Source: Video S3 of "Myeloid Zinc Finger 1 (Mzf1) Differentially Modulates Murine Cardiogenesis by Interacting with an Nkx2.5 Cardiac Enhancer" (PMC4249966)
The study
The authors ask whether Mzf1, known as a blood-lineage transcription factor, influences the formation of cardiac progenitor cells. They use mouse embryonic stem (ES) cells differentiated in vitro as embryoid bodies (hanging drop method), with Mzf1 overexpression switched on by doxycycline during different time windows.

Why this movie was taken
It shows living embryoid bodies of the tetO-Mzf1 / Nkx2.5 CE eGFP line on day 8 of differentiation, with doxycycline given from day 5. It is to be compared with the same line without doxycycline and with the parent line, filmed separately. Green is eGFP driven by an Nkx2.5 cardiac enhancer, marking cells in which that enhancer is active (cardiac progenitors). Single fluorescence view, magnification 100×, no scale bar or clock. The movie is assembled from a series of 50–70 single pictures and is not real time; the frame interval is not given, so the rate of any movement cannot be read from it.

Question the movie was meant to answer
What do the eGFP-positive areas look like when Mzf1 is overexpressed from day 5, and do they move, and if so how?

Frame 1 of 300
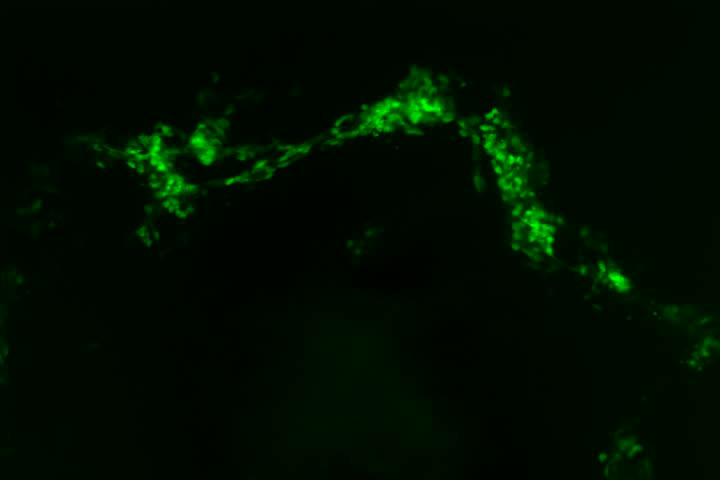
Mouse ES cells in an embryoid body partly replay early development: some become mesoderm, and some of that mesoderm commits to the heart lineage and switches on Nkx2.5, a core cardiac transcription factor. In this line the Nkx2.5 cardiac enhancer drives eGFP, so bright cells are cardiac progenitors or their recent descendants, since eGFP outlasts the enhancer activity that made it. Doxycycline has induced Mzf1 since day 5, about when cardiac progenitors usually emerge in such cultures. The experiment asks whether this enlarges or alters that population, and whether the tissue moves. By day 8 ES-derived cardiomyocytes can start spontaneous beating, driven by calcium-triggered sarcomere shortening and synchronised through gap junctions.

Here, the enhancer is active in many cells, but regionally: eGFP-positive cells form dense clusters along a broken arc, joined on one side by thin strands of elongated, aligned cells, with a few dim groups elsewhere. The arc probably follows the rim of the embryoid body or its outgrowth, and the dark interior presumably holds eGFP-negative cells, unseen in this channel. The strands could couple clusters mechanically and electrically, but one still frame shows neither contraction nor migration. Nor can it show that Mzf1 increased the signal; that needs the doxycycline-free control.

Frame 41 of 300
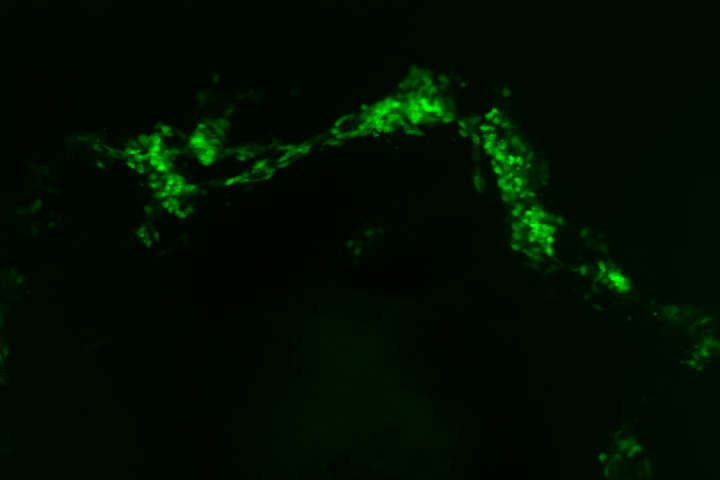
The cardiac tissue is moving: much of the arc makes small, reversible, coordinated displacements, most simply read as beats. It starts in the displaced position, relaxes at frame 11, is displaced again over frames 26–35, and is back at rest by frame 41. Each time the middle of the dense column shifts toward the apical cluster, the small detached group shifts toward the branched cluster, and the lower strand slides sideways. These parts move together by at most about 0.4 pixel, under a tenth of a bright cell's width, so the cells keep their neighbours. The rounded cluster above the strands and the upper branched cluster barely move, so the field itself is not jolting.

Return to the same position suggests contraction and relaxation rather than migration, which would accumulate. Synchrony across the arc probably reflects electrical coupling, but cells could also be dragged by contracting, unlabelled neighbours. eGFP brightness is steady, as expected of a long-lived reporter, and says nothing about calcium or sarcomeres.

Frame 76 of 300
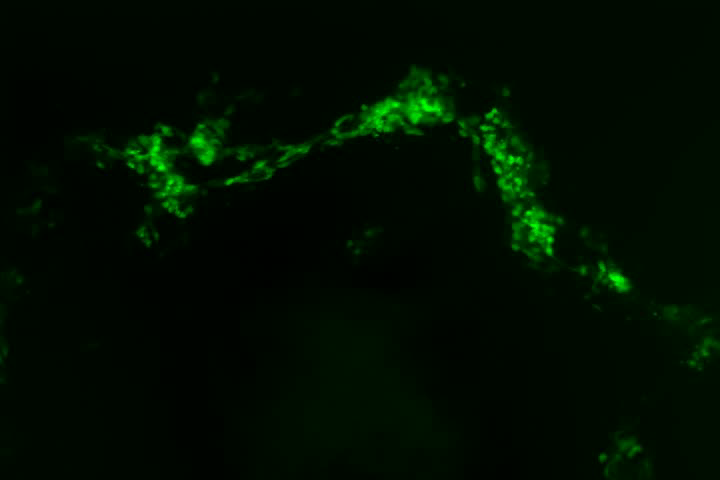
The cardiac tissue makes another, longer coordinated displacement, from frame 51 to frame 75, and is back near rest at frame 76. The same parts move as before: the middle of the column and the lone elongated cell beside it shift together toward the apical cluster, the detached group shifts toward the branched cluster, and the lower strand slides sideways, while the rounded cluster hardly moves. The column's middle approaches its top by roughly one per cent of the distance between them, as local shortening would produce. eGFP in the main clusters changes by only about two per cent.

The repeated pattern of movement makes beating the likeliest explanation, with the tissue contracting through the same attachments each time. Each picture is held for five frames, so this displacement spans five pictures. It may be one sustained contraction, or several beats each sampled near the same phase; with an unknown picture interval, neither its duration nor a beat rate can be read.

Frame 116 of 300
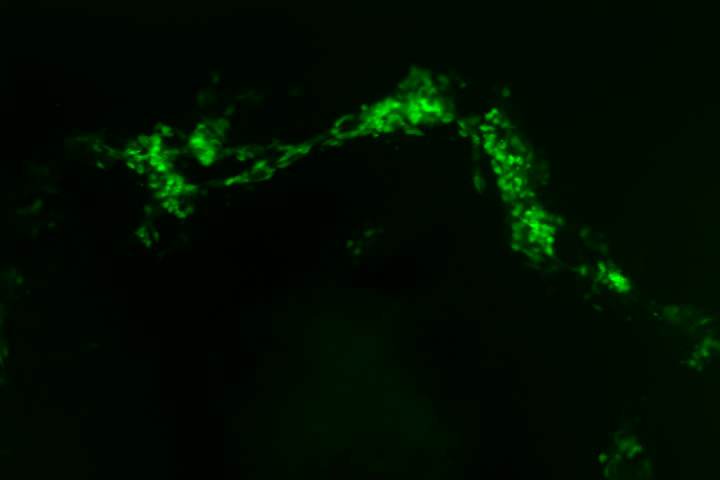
The cardiac tissue stays near its rest position through most of this interval, then begins another coordinated displacement just as it ends. From frame 77 to frame 115 the column, strands and clusters show only a slow shift of a fraction of a pixel, shared by most of the field and probably stage or specimen drift. At frame 116 the column's middle again starts toward the apical cluster, the detached group starts toward the branched cluster, and the lower strand starts sideways, at about half the size of the earlier displacements. eGFP stays steady.

This long quiet run followed by the same movement fits contractile tissue that was relaxed when sampled, rather than tissue that has not yet become contractile. The partial displacement may be a weaker contraction or a picture taken midway through one. Since the pictures are sparse and their timing unknown, the quiet run could be a real pause or a series of pictures that fell between beats.

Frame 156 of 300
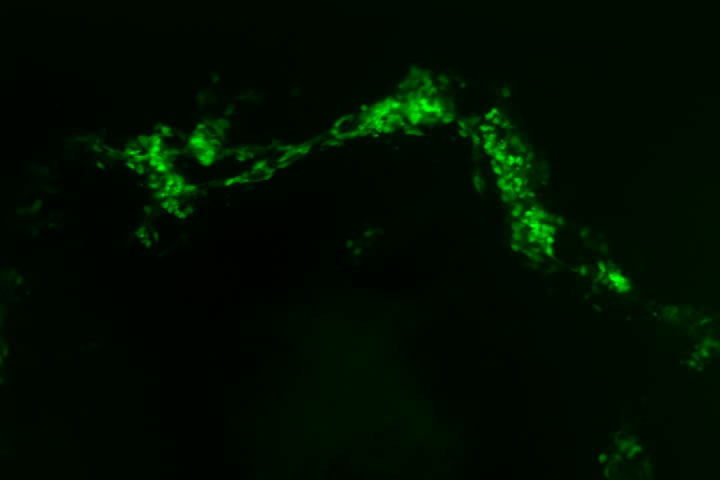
The cardiac tissue completes the displacement begun at frame 116: it reaches full size over frames 121–125, is nearly back at frame 126, and then rests to frame 156. The column's middle moves about half a pixel toward the apical cluster, while the two sides of the apical cluster draw slightly together. The detached group and lower strand move with them. The ring-like loop where the strand enters the apical cluster shifts slightly toward that cluster and returns, so the strand does follow changing force along the arc.

Converging movement within a cluster is what local contraction would produce, and argues against passive drift. Simultaneous movement of separated parts suggests that they work together, through gap junctions, through mechanical pull, or through unlabelled tissue between them; the reporter cannot separate these. The upper branched cluster stays nearly fixed, probably because it is better anchored or less contractile. Whether Mzf1 affects this activity cannot be judged from one embryoid body.

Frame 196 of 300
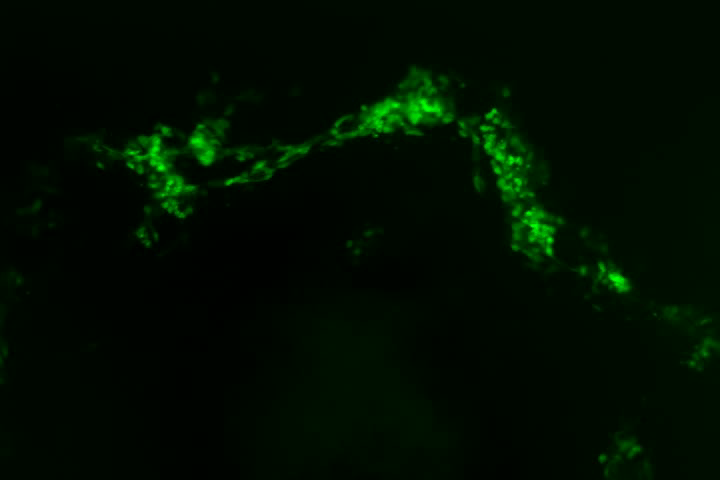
The cardiac tissue is mostly at rest, with one weak and local movement at frames 181–190. Then the cluster beyond the column shifts slightly toward the column and the cells farther along the same side shift too, by only 0.1–0.2 pixel, while the column's middle and the detached group hardly leave their rest positions. All are close to rest again by frame 196, and eGFP does not change.

The likeliest reading is a partial or local contraction at this end of the arc, though so small a shift is less certain than the larger ones. If real, it suggests that coupling along the arc is incomplete, or that the pictures caught a beat at its start or end. The rest of the interval shows relaxed tissue: the straight strands could still carry steady tension from non-muscle actomyosin, balanced by adhesion, because constant force produces no movement. A calcium reporter would show whether this end can fire alone.

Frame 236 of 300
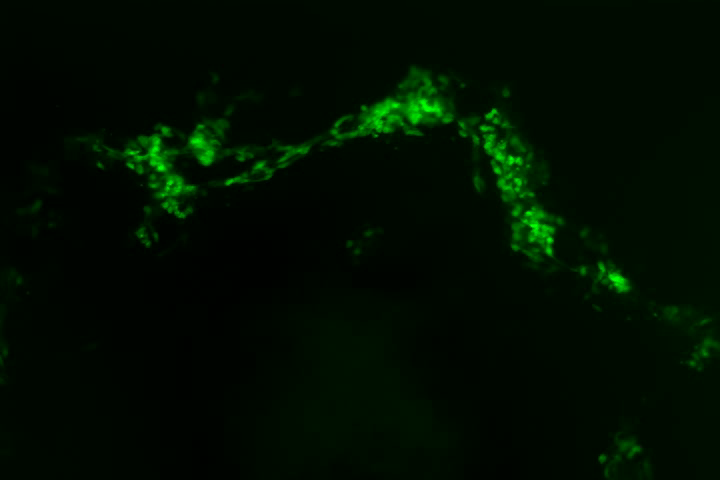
The cardiac tissue stays at rest throughout this interval, with no displacement above the slow shift shared by most of the field. The dense column, the detached group and the lower strand, which moved most in the earlier contractions, all hold their positions to within a few hundredths of a pixel once that drift is allowed for. eGFP is steady too.

Having already moved and returned several times, these cells are better described as relaxed or between beats than as not yet contractile. ES-derived cardiomyocytes can beat irregularly, so this may be a true pause. Equally, pictures taken at regular intervals can fall repeatedly in the relaxed phase, which takes up much of each beat, and give the same still run. The movie cannot tell these apart, because the interval between pictures is unknown and eGFP reports lineage rather than electrical activity.

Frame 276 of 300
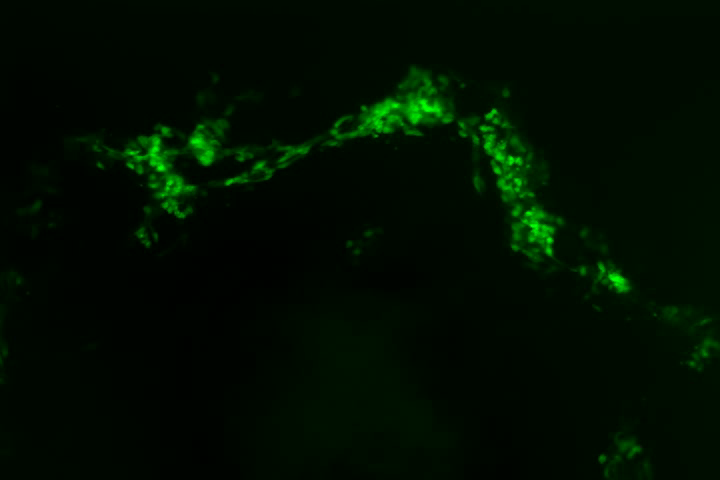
The cardiac tissue leaves its rest and makes its largest coordinated displacement, from frame 246 to frame 270, returning by frames 271–276. The detached group moves about 0.6 pixel toward the branched cluster and the column's middle about 0.5 pixel toward the apical cluster; the cluster beyond the column is drawn back toward it, and the two sides of the apical cluster converge. The rounded cluster moves much less, and the separate cluster farthest from the strands does not move at all.

The pattern is the same as in earlier events, which supports repeated contraction through fixed attachments. Its full size after a long rest argues against a progressive loss of contractility. It spans five pictures, so it may be one long contraction or successive beats caught at a similar phase. Full recoil without neighbour exchange shows that the cells are not rearranging: the clustered pattern was probably built before filming, by local commitment, division and cell movement in unknown proportions.

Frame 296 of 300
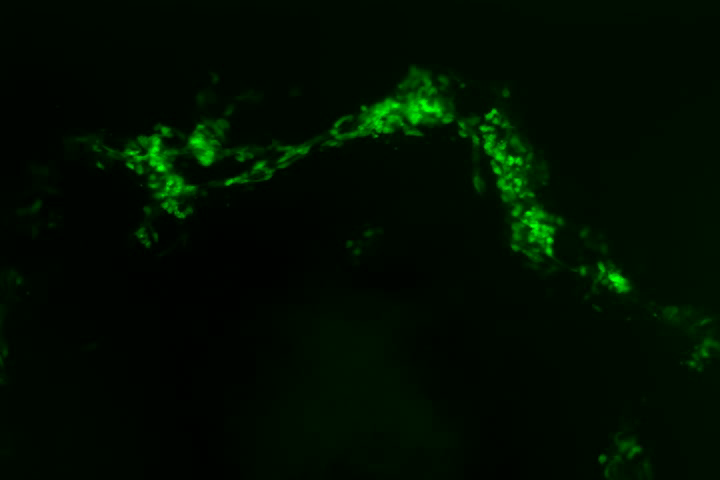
The cardiac tissue ends the recording relaxed, with no further coordinated displacement after frame 276. In the branched cluster the rounded cells keep their neighbours, and the detached group, which had been drawn toward it, stays at its rest distance. The dense column and the process to the next cluster also hold still, and eGFP is steady.

Over the whole movie, Nkx2.5 enhancer-marked cells therefore form several dense clusters, partly joined by strands, and much of this arc repeatedly moves together and returns. This is most simply explained by beating of cardiomyocytes among or beside the marked cells. Migration is not seen: the remaining slow shift, about one pixel from start to end, is largely shared by the field. The irregular spacing of movements gives no heart rate, because the real picture interval is unknown. Whether Mzf1 altered the abundance, pattern or strength of contraction depends on comparison with the untreated and parent lines.

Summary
In this embryoid body, mouse ES cells have partly replayed early heart development, and a subset has activated the Nkx2.5 cardiac enhancer, which drives eGFP. Doxycycline has induced Mzf1 since day 5. By frame 1, eGFP-positive cells already form several dense clusters along a broken arc, partly joined by strands of elongated cells. Much of this arc then makes small, reversible, synchronous movements: it is displaced in frames 1–10, 26–35, 51–75, 116–125 and 246–270 and returns to rest after each, with a weaker, local movement at frames 181–190. Each time the column's middle shifts toward the apical cluster, the detached group toward the branched cluster, and the lower strand sideways, by at most about 0.6 pixel, under a tenth of a bright cell's width. This is most likely beating, driven by sarcomere shortening in cardiomyocytes; in another hanging-drop culture, wild-type mouse ES cells also began to beat at day 8 (PMC10729424). The same cells keep their neighbours and eGFP in the main clusters changes by less than about five per cent, so the pattern was built before filming. Real time is unknown, so frame numbers give order but no rates.

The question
With Mzf1 induced from day 5, the eGFP-positive areas are multiple, dense, regional clusters, several joined by thin strands. They do move: sixty pictures, each held for five frames, catch five clear coordinated displacements in which parts of the arc converge and then return. This fits weak, synchronised beating, not migration; the slow shift of about one pixel over the movie is largely shared by the field. The eGFP itself does not report contraction, so some marked cells may be pulled by unlabelled neighbours. Both the parent line and the line without doxycycline also show repeated reversible movements in their movies, so movement of this kind does not require Mzf1 induction. Those movements recur about every four to five pictures in the parent and every two to three without doxycycline. This cannot be read as a difference in beat rate, because picture timing is unknown and there is one movie per condition. Nor can one embryoid body each establish that Mzf1 changed the abundance or pattern of the clusters.

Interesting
1. The arc does not move evenly. The column's middle, the detached group and the lower strand move most, while the upper branched cluster and a separate cluster far from the strands stay nearly still. The difference is clear, but still parts may be anchored, uncoupled or not contractile. Calcium imaging with troponin T and connexin staining would separate these.

2. The eGFP-positive cells take two forms: rounded cells packed in clusters, and elongated cells aligned in strands that enclose small loops. The strands could be tissue under tension or another fate, since Nkx2.5-expressing progenitors can also form endothelium (PMC5825863). The shapes are clear, but their identity is a guess. Staining for troponin T, CD31 and smooth muscle actin, plus laser cutting to look for recoil, would test this.

3. The clusters follow an arc, with only a small, dim group inside it. Enhancer activity may depend on local signals, perhaps at the embryoid body's rim. I am moderately sure of the pattern but unsure of its cause. Brightfield imaging, three-dimensional sections and staining for endoderm and mesoderm markers would help.

4. Neighbouring cells differ in brightness. This could reflect different enhancer activity or time since activation, but cell thickness and focus may contribute, so confidence is low. Sorting bright and dim cells for expression analysis and tracking single cells from day 5 would separate these.

